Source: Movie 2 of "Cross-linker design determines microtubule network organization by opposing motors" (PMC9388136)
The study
The authors mix purified porcine brain tubulin with two purified human mitotic kinesins that can cross-link microtubules, and film how microtubules growing in solution become organized. HSET (kinesin-14) walks toward microtubule minus ends; KIF11 (kinesin-5) walks toward plus ends. There are no cells. Computer simulations accompany the experiments.

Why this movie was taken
It tests both motors together at low tubulin concentration (10 µM), with HSET fixed at 20 nM and KIF11 varied. Left panel (a): 5 nM KIF11. Right panel (b): 20 nM KIF11. Magenta: tubulin (CF640R-labelled); yellow: mCherry-HSET; cyan: KIF11-mGFP; overlapping signals give mixed colours or white. Docetaxel promotes microtubule nucleation and stabilizes the microtubules. Spinning-disk confocal imaging in a sealed flow chamber about 80 µm thick at 33 °C; the related figure shows maximum projections around the chamber midplane. One image per minute, printed clock 0 to 99 min; imaging began 3 to 4 min after warming. Scale bar 100 µm.

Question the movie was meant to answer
How do microtubules and the two motors arrange themselves over time when both motors are present, and does this depend on the ratio of the motors?

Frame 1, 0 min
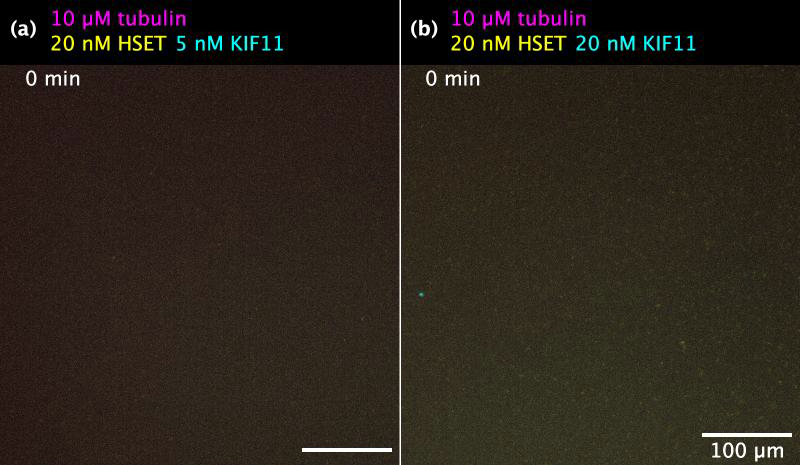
Tubulin dimers here polymerize into polar microtubules, with docetaxel aiding nucleation and blocking disassembly, while two motors that can each hold two microtubules at once pull on them. HSET carries a motor at one end and a second microtubule-binding site in its tail, so it can haul one filament toward the minus end of another and is known to gather minus ends into asters. KIF11 is a tetramer with motor pairs at both ends; it walks toward plus ends, slides antiparallel microtubules apart and can itself gather plus ends. In spindles the two work against each other. By holding HSET at 20 nM and raising KIF11 from 5 to 20 nM, the experiment asks whether their balance alone decides how the filaments are organized.

For now neither mixture shows order: tubulin and both motors are spread almost evenly, with no resolvable filaments, bundles or asters, a few minutes after warming. The broad shading is probably uneven illumination. Faint HSET-rich specks, more evident with 20 nM KIF11, may be motors collecting on the first short microtubules, or small protein clusters; one frame cannot tell. The single bright KIF11 spot is probably an aggregate. Short microtubules may already exist below what this magnification resolves.

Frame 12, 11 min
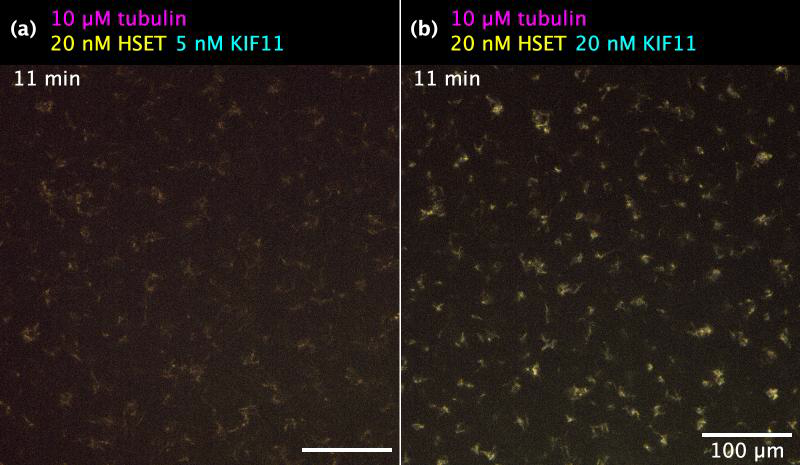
Microtubules have nucleated throughout both mixtures, and the motors are now bundling them and pulling neighbouring bundles into clusters. Short HSET-decorated threads are everywhere by 2 min, which supports reading the first specks as motors on nascent filaments. They lengthen and branch until about 6 min; from 7 min the clusters become fewer, larger and brighter, as expected if they merge rather than merely grow. The solution between them dims in both mixtures, more with 20 nM KIF11, but almost all of this happens by 2-3 min and then stops. Motors loading onto the first filaments would explain it, though refocusing or bleaching could contribute; the later clustering therefore mainly rearranges motors that are already bound.

With 20 nM KIF11 the clusters are compact, with bright HSET-rich cores and short protruding bundles; with 5 nM they remain faint and wispy. Extra KIF11 probably adds cross-links that help capture and compact filaments, so at this stage it does not simply oppose HSET. It might also increase polymer, since kinesin-5 promotes microtubule growth in other assays (PMC4600729). The motors still largely overlap, and filament polarity is unresolved, so calling these clusters asters would be premature.

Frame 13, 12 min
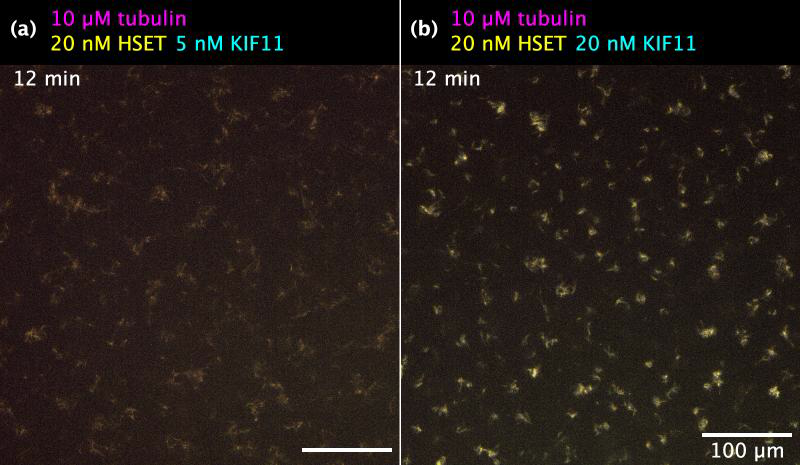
With 20 nM KIF11, the clusters mostly tighten in place this minute rather than join their neighbours. Most keep their positions and spacing, but several elongated ones draw in: one loses much of its trailing tail, and another pulls a side bundle closer to its core. That fits motors sliding filaments that are already cross-linked. Capturing a separate cluster is probably slower, because its filaments must first come within reach. Some clusters may only have rotated or drifted in depth, so single shape changes are weak evidence.

A few clusters now show short bundles splaying from a bright core, while others remain irregular or ring-like, so polarity sorting is still not demonstrated. HSET and KIF11 show no clear separation. With 5 nM KIF11 the network is still fainter and wispier, but it has begun to coarsen: neighbouring threads gather into larger, loosely branched patches, and separate objects become fewer. The weaker mixture is therefore starting to gather filaments too, about five minutes after the stronger one and into looser patches.

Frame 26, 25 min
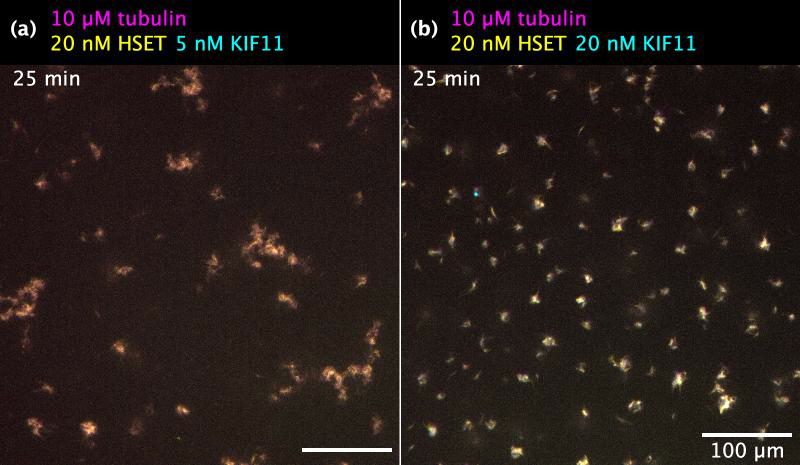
The 5 nM KIF11 mixture now gathers filaments over far longer distances. Its wispy network joins into branching chains by 14 to 18 min, then contracts into a few dense, irregular clumps separated by emptied solution; one arch about 150 µm across at 18 min shrinks to roughly 70-80 µm. It also drifts through the field, but drift alone would not shorten it. Probably motors, mainly HSET, pull on filaments linked across neighbouring clusters, so contraction spreads along the chain.

With 20 nM KIF11, clusters stay small and separate, but they do merge locally: their number in view roughly halves, from about 170 to 90, while the typical cluster doubles in area. My earlier suggestion that extra KIF11 aids capture now needs limiting to such short-range compaction. Early compaction may leave too few long bundles to bridge the gaps, or KIF11 may oppose HSET-driven gathering.

Tubulin signal rises relative to HSET in both mixtures, consistent with continuing polymer growth on limited motor. Some KIF11-rich clusters show pale cores with HSET-rich edges, but stable motor separation remains unproven.

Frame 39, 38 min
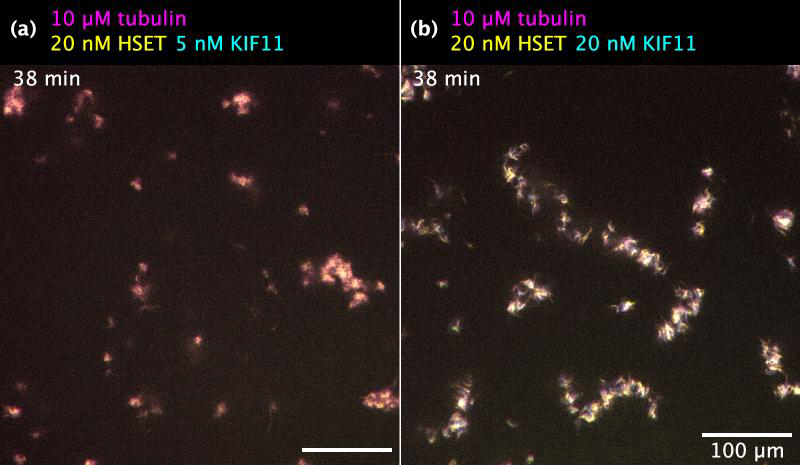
With 20 nM KIF11, the separate clusters now begin joining over long distances, so the higher motor level delayed large-scale gathering rather than preventing it, correcting my earlier contrast. Clusters are still mostly scattered at 29 min, line up in loose rows by 32 min, and form beaded chains by 36 to 38 min, some over 100 µm long, leaving emptied solution between. One row also shortens from roughly 90 to 70 µm by 36 min, which fits motors pulling on linked filaments. Continued microtubule growth probably lets protruding bundles reach neighbours, where either motor can cross-link them. The whole field drifts, so flow could help bring clusters together.

The joined clusters stay recognizable, with HSET-rich streaks beside paler, bluish-violet parts where KIF11 and tubulin contribute more. This hints at local motor separation, but polarity is unresolved.

With 5 nM KIF11, the main clump densifies and small clusters remain isolated, probably because few bundles bridge the gaps. Tubulin continues to gain on HSET.

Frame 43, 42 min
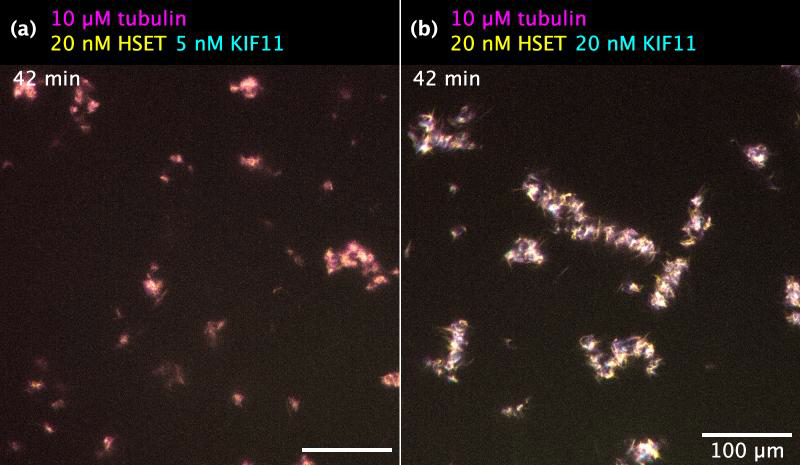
With 20 nM KIF11, the beaded chains now contract along their length and fuse into continuous, thicker bars. The longest shortens from about 210 to 170 µm, mostly as its curved upper arm draws in, and the gap between its two halves closes by 41 to 42 min. The neighbouring W-shaped chain narrows from roughly 110 to 90 µm, and a ring-like cluster fills in. Drift cannot explain these internal changes. Shortening near 10 µm/min is close to the 9 µm/min at which HSET-tubulin assemblies walk in another assay (PMC6037785), so it does not by itself require many motors in series. A loaded, cross-linked bar should slide more slowly at each contact, however, so the shortening is probably shared among several contacts along the chain. Separate chains also approach each other, with no clear bridge visible, so flow may contribute there.

The bars stay bristly: HSET-rich bundles stand beside paler patches richer in KIF11 and tubulin, so fusion has not mixed the motors evenly. Polarity remains unresolved.

With 5 nM KIF11, the main clump draws in a nearby satellite, but most small clusters stay isolated, as expected if few filaments link them.

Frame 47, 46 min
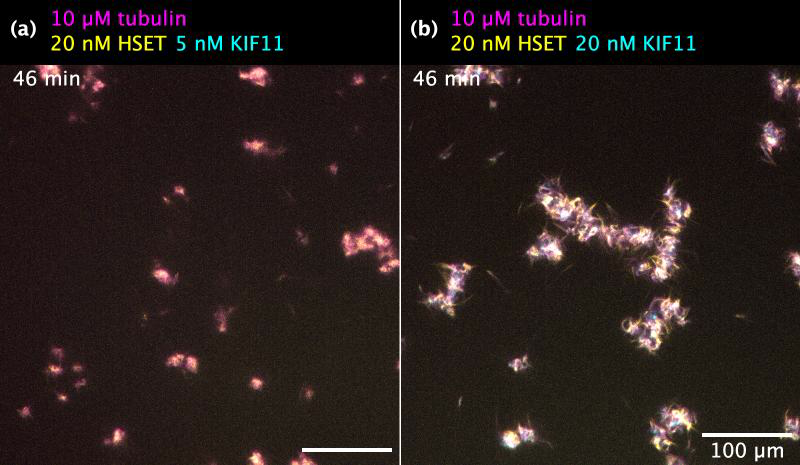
With 20 nM KIF11, microtubule chains that had contracted separately now join into one branched network. The neighbouring pair of clusters closes its own gap and meets the end of the long bar by 45 to 46 min, also taking in a small satellite. Free clusters are carried 50 to 70 µm past during this time, while the bar hardly moves as a whole and one member of the pair travels more than 10 µm toward it, across the drift. Flow helps carry the other member in, but shared flow alone cannot explain the junction. Faint bundles, unseen earlier, probably bridged the gap, letting motors reel it in. The bar meanwhile shortens from about 170 to 145 µm, slower than before, and the W-shaped chain folds from roughly 90 to 75 µm.

Longer bristles now project from the bars, fitting continued microtubule growth or bundling. The folded chain holds a KIF11-rich patch among HSET-rich arcs and rings, strengthening the case for local motor separation, though polarity remains unresolved.

With 5 nM KIF11, one wispy patch condenses into paired bright foci, perhaps partly by entering focus; most clusters stay isolated.

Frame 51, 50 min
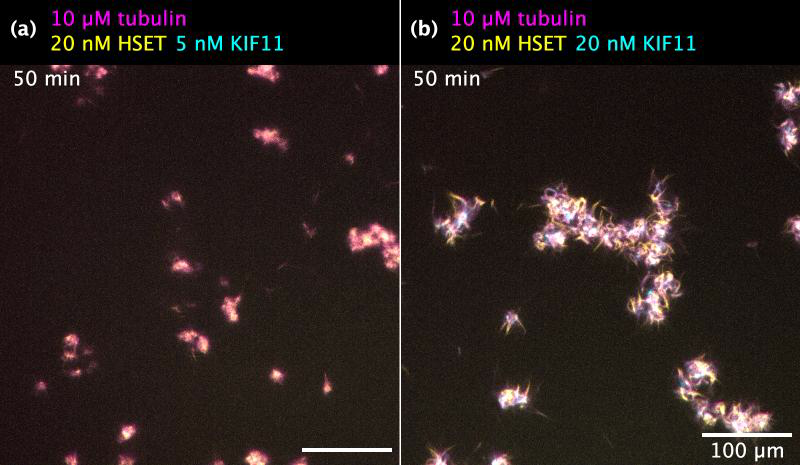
With 20 nM KIF11, the branched microtubule network keeps contracting, but now as a thickening of its body. It shortens from about 170 to 155 µm, the side arm draws in toward the junction, and the satellite by the opposite end closes most of its gap. The folded chain tightens from roughly 75 to 60 µm and nearly reaches the network. That approach is weak evidence for pulling, because free clusters drift the same way, and faster, while the network barely moves.

HSET-rich bundles increasingly project outward, with KIF11-rich foci persisting inside. One small cluster changes from a compact knot to a paler core with splayed HSET-rich legs, although rotation could contribute. If each motor collects at the ends it walks toward, plus ends may be gathering inside and minus ends outside; polarity itself is still unseen.

With 5 nM KIF11, one wispy cluster condenses, but most clumps simply drift and stay separate, probably lacking bridging filaments.

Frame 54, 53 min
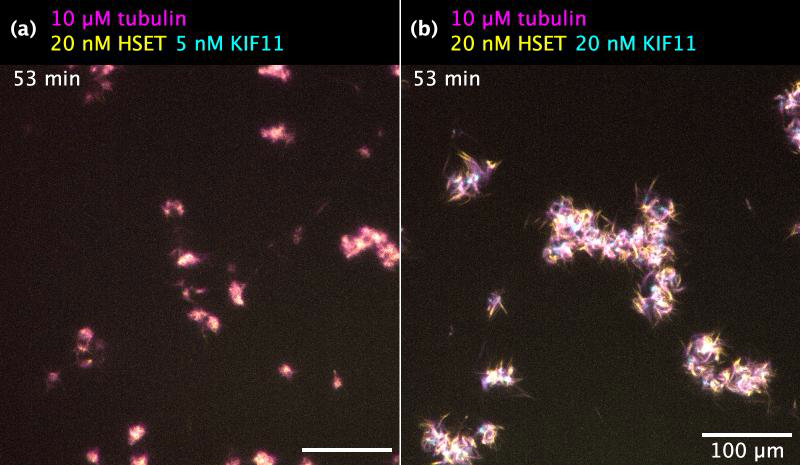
With 20 nM KIF11, the microtubule network is still contracting, but slowly, and most of the action is now its arms and neighbours being reeled in. The network shortens only from about 155 to 150 µm as its far end tilts and moves inward. That end moves against the drift of nearby free clusters, so internal pulling is more likely than flow. The side arm also retracts, and the folded chain's bundles now appear to touch the junction. A separate curved chain folds up, its two ends closing from roughly 85 to 65 µm, as expected if motors slide filaments shared along it. Slower shortening of the network probably reflects dense, heavily cross-linked bundles with less room to slide.

KIF11-rich centres persist within a ring on the side arm and a free cluster, whose HSET-rich bundles splay outward. This strengthens the case for local motor separation, though polarity is still unseen.

With 5 nM KIF11, a few central clumps move slightly closer, but nearly all remain separate and drift, so bridging there still seems rare.

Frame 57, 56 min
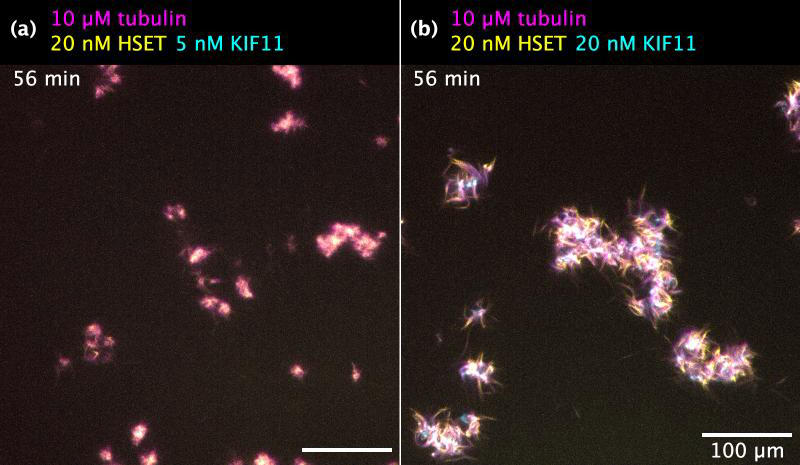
With 20 nM KIF11, the microtubule network keeps contracting slowly, from about 150 to 137 µm, as its far end and side arm draw inward and the folded chain packs against the junction. The curved chain comes nearer, closing the gap from roughly 40 to 25 µm, and fine bundles now reach into that gap. Since free clusters drift the same way at similar or greater speed, flow may deliver the chain; motors could reel it in once bundles cross-link. A smaller paired cluster also shortens, from about 85 to 75 µm.

Two free clusters look more star-like, and the large bristly one keeps KIF11-rich foci between HSET-rich outer bundles. This fits local motor separation, though polarity is still unseen.

With 5 nM KIF11, clumps stay separate, but the largest moves opposite to the small ones without visible links. Flow probably differs with depth, so my earlier argument that motion against drift implies pulling is weaker; the shortening within linked structures remains better evidence.

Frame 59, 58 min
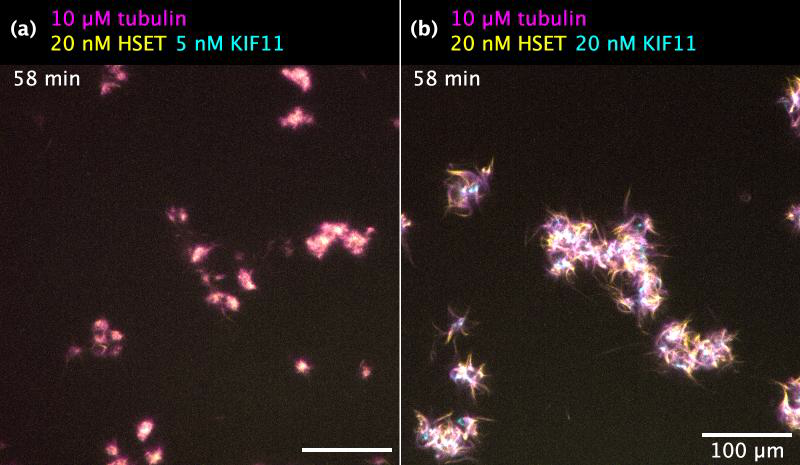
With 20 nM KIF11, the microtubule network and the curved chain are about to meet, but this interval is mostly transport rather than contraction. Their gap narrows from roughly 25 to 15 µm over two minutes, yet the chain keeps its length near 90 µm and the network shortens by only a few micrometres. A similar cluster enters from the chain's far side moving the same way, so flow probably supplies much of the approach. Thin bundles from the network's lower tip now almost touch the chain; if they overlap, either motor could cross-link them and start pulling.

The smallest free cluster opens into a clearer star, with a bluish KIF11- and tubulin-rich core and HSET-rich arm tips, and the side arm keeps a KIF11 focus inside an HSET-rich ring. That supports motors segregating, plausibly with plus ends inside, though rotation may improve the view and polarity is unseen.

With 5 nM KIF11, clumps drift, some closer together, without visible joining.

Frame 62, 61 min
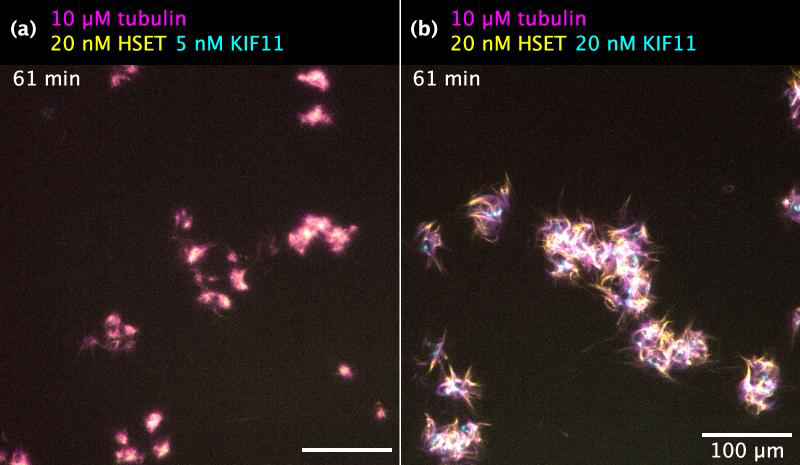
With 20 nM KIF11, the curved chain now reaches the branched network's lower arm. Their dense parts are under about 10 µm apart and their outer bristles nearly interlock, so motors could soon cross-link them, though neither body yet deforms as if pulled by the other. The chain advances about 11 µm in the first minute and 7 in the last, while the cluster behind it slows too. Shared slowing argues for flow rather than a motor grip that tightens on contact. The chain itself shortens only slightly, to about 85 µm, while the network keeps its slow internal contraction, losing about 7 µm.

The newcomer's gap to the chain still narrows, from roughly 50 to 35 µm, and faint bundles now extend into it. The small star also closes on its neighbour, perhaps along shared arms. A second small star enters beside the large bristly cluster, again with a KIF11 focus and HSET-rich arms. KIF11 foci persist inside HSET-rich rims, including in the newcomer, so local motor separation recurs across structures.

With 5 nM KIF11, the largest clump approaches the central group. Faint wisps lie between them, so sparse bridging is possible, but nothing joins.

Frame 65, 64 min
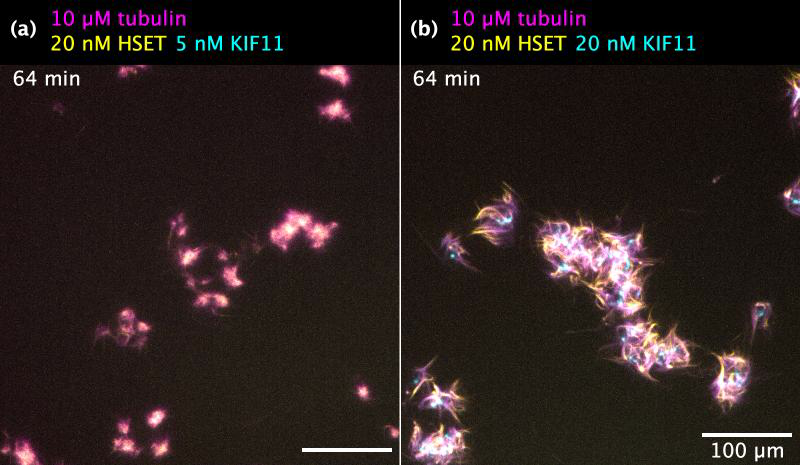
With 20 nM KIF11, the curved chain and the network's lower arm now look close to mechanically coupled. Fine bundles cross most of their narrow gap, and the arm swings sideways by about 10 µm in the chain's direction while the network's far end hardly moves. Motor-cross-linked bundles could be dragging it, but shared flow remains possible, because the chain and the newcomer behind it again slow together in the last minute. The clearer sign of motor work is internal: the chain shortens steadily from roughly 85 to 77 µm.

The newcomer's gap to the chain narrows to about 26 µm, and a small free cluster arrives with a KIF11-rich core and a long bundle trailing toward it. The first small star swings closer to its neighbour and keeps its KIF11 focus. The second closes on the large bristly cluster, their KIF11 foci coming from about 90 to 75 µm apart, so motor separation persists even in small assemblies.

With 5 nM KIF11, the largest clump nears the central group without changing length, which fits transport better than contraction; nothing joins.

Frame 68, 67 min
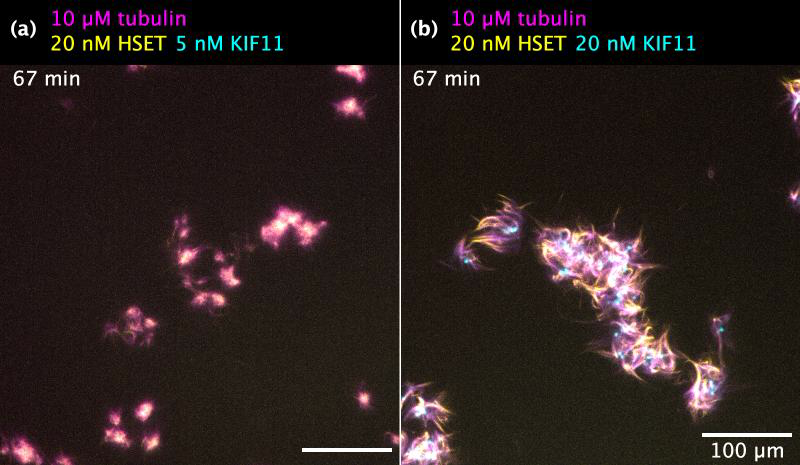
With 20 nM KIF11, the microtubule network is now acquiring a new link: HSET-rich bundles from the newcomer reach the curved chain, and their gap shrinks from about 26 to 10-15 µm. The chain shortens from roughly 77 to 68 µm, mainly because the end facing the newcomer draws in while its network side shifts little. An end retreating from its new contact suggests sliding inside the chain, rather than stretching by that link. Flow still carries the newcomer, but its approach no longer slows, so a motor grip is plausible.

The small cluster trailing a bundle also closes on the newcomer, its KIF11 focus intact as the bundle tip reaches it. The second small star and the large bristly cluster become the pair to watch: their KIF11 foci come from about 75 to 65 µm apart, and HSET-rich arms now span them, while the first small star is leaving the field. Both keep KIF11 foci, so linking apparently proceeds through HSET-rich outer bundles.

With 5 nM KIF11, the largest clump moves nearer the central group, hardly shortening; faint wisps lie between, but nothing joins.

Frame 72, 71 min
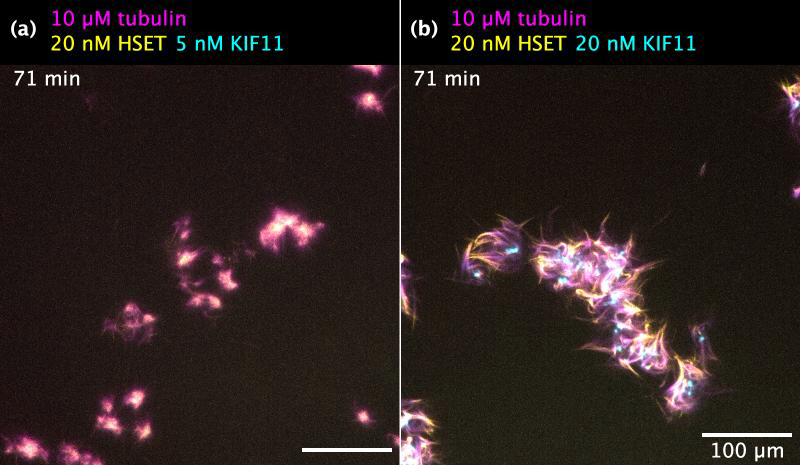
With 20 nM KIF11, the network and the curved chain now appear to contract as one body. KIF11 foci in the network's upper part and in the chain move toward each other, from about 120 to 107 µm apart. Shared flow would not draw the two sides together like this, so bundles at the junction are probably carrying motor force. This strengthens the earlier, uncertain case for coupling.

The same inward pull reaches the appendages. The newcomer advances more than 20 µm and gains nearly that much on the chain's KIF11 foci, leaving its HSET-rich bundles almost against the chain, while the small cluster trailing a bundle moves from roughly 68 to 55 µm from the newcomer's focus. The second small star and the bristly cluster, now both star-like, draw together too, from about 63 to 50 µm between KIF11 foci, and the larger nears the network's upper end. Their foci stay distinct while the spanning HSET-rich arms shorten, consistent with motors sliding filaments between KIF11-rich centres, though rotation could foreshorten them and polarity is unseen.

With 5 nM KIF11, clumps mostly hold their shape or drift; the largest has not joined the central group.

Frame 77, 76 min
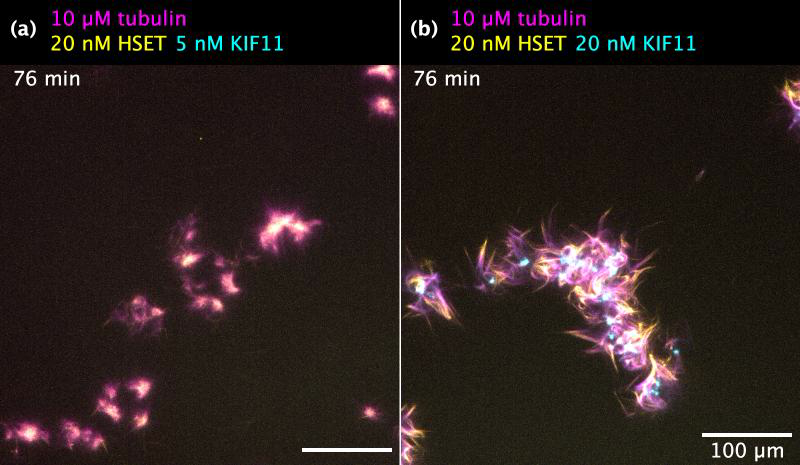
With 20 nM KIF11, the microtubule network is drawing its appendages inward from both sides. The newcomer moves about 35 µm, folding under the former curved chain so their HSET-rich bristles now overlap; its KIF11 foci come from roughly 90 to 77 µm from one in the chain that can be followed throughout. The cluster trailing it follows, closing from about 60 to 47 µm. Meanwhile the two stars move 18 to 20 µm, mainly the opposite way, and the larger now meets the network's upper end. Opposed convergence onto a more slowly moving body is hard to get from one shared flow, so motors sliding bridging filaments are the likelier cause.

The stars' foci also keep approaching, from about 50 to 43 µm apart, so the pair shortens while it is hauled in, with some rotation. Another KIF11-cored cluster with splayed HSET-rich legs arrives behind them, joined by a very faint thread, perhaps the next bridge. KIF11 foci survive these contacts, so joining has not yet erased motor separation.

With 5 nM KIF11, clumps shift slightly and none joins.

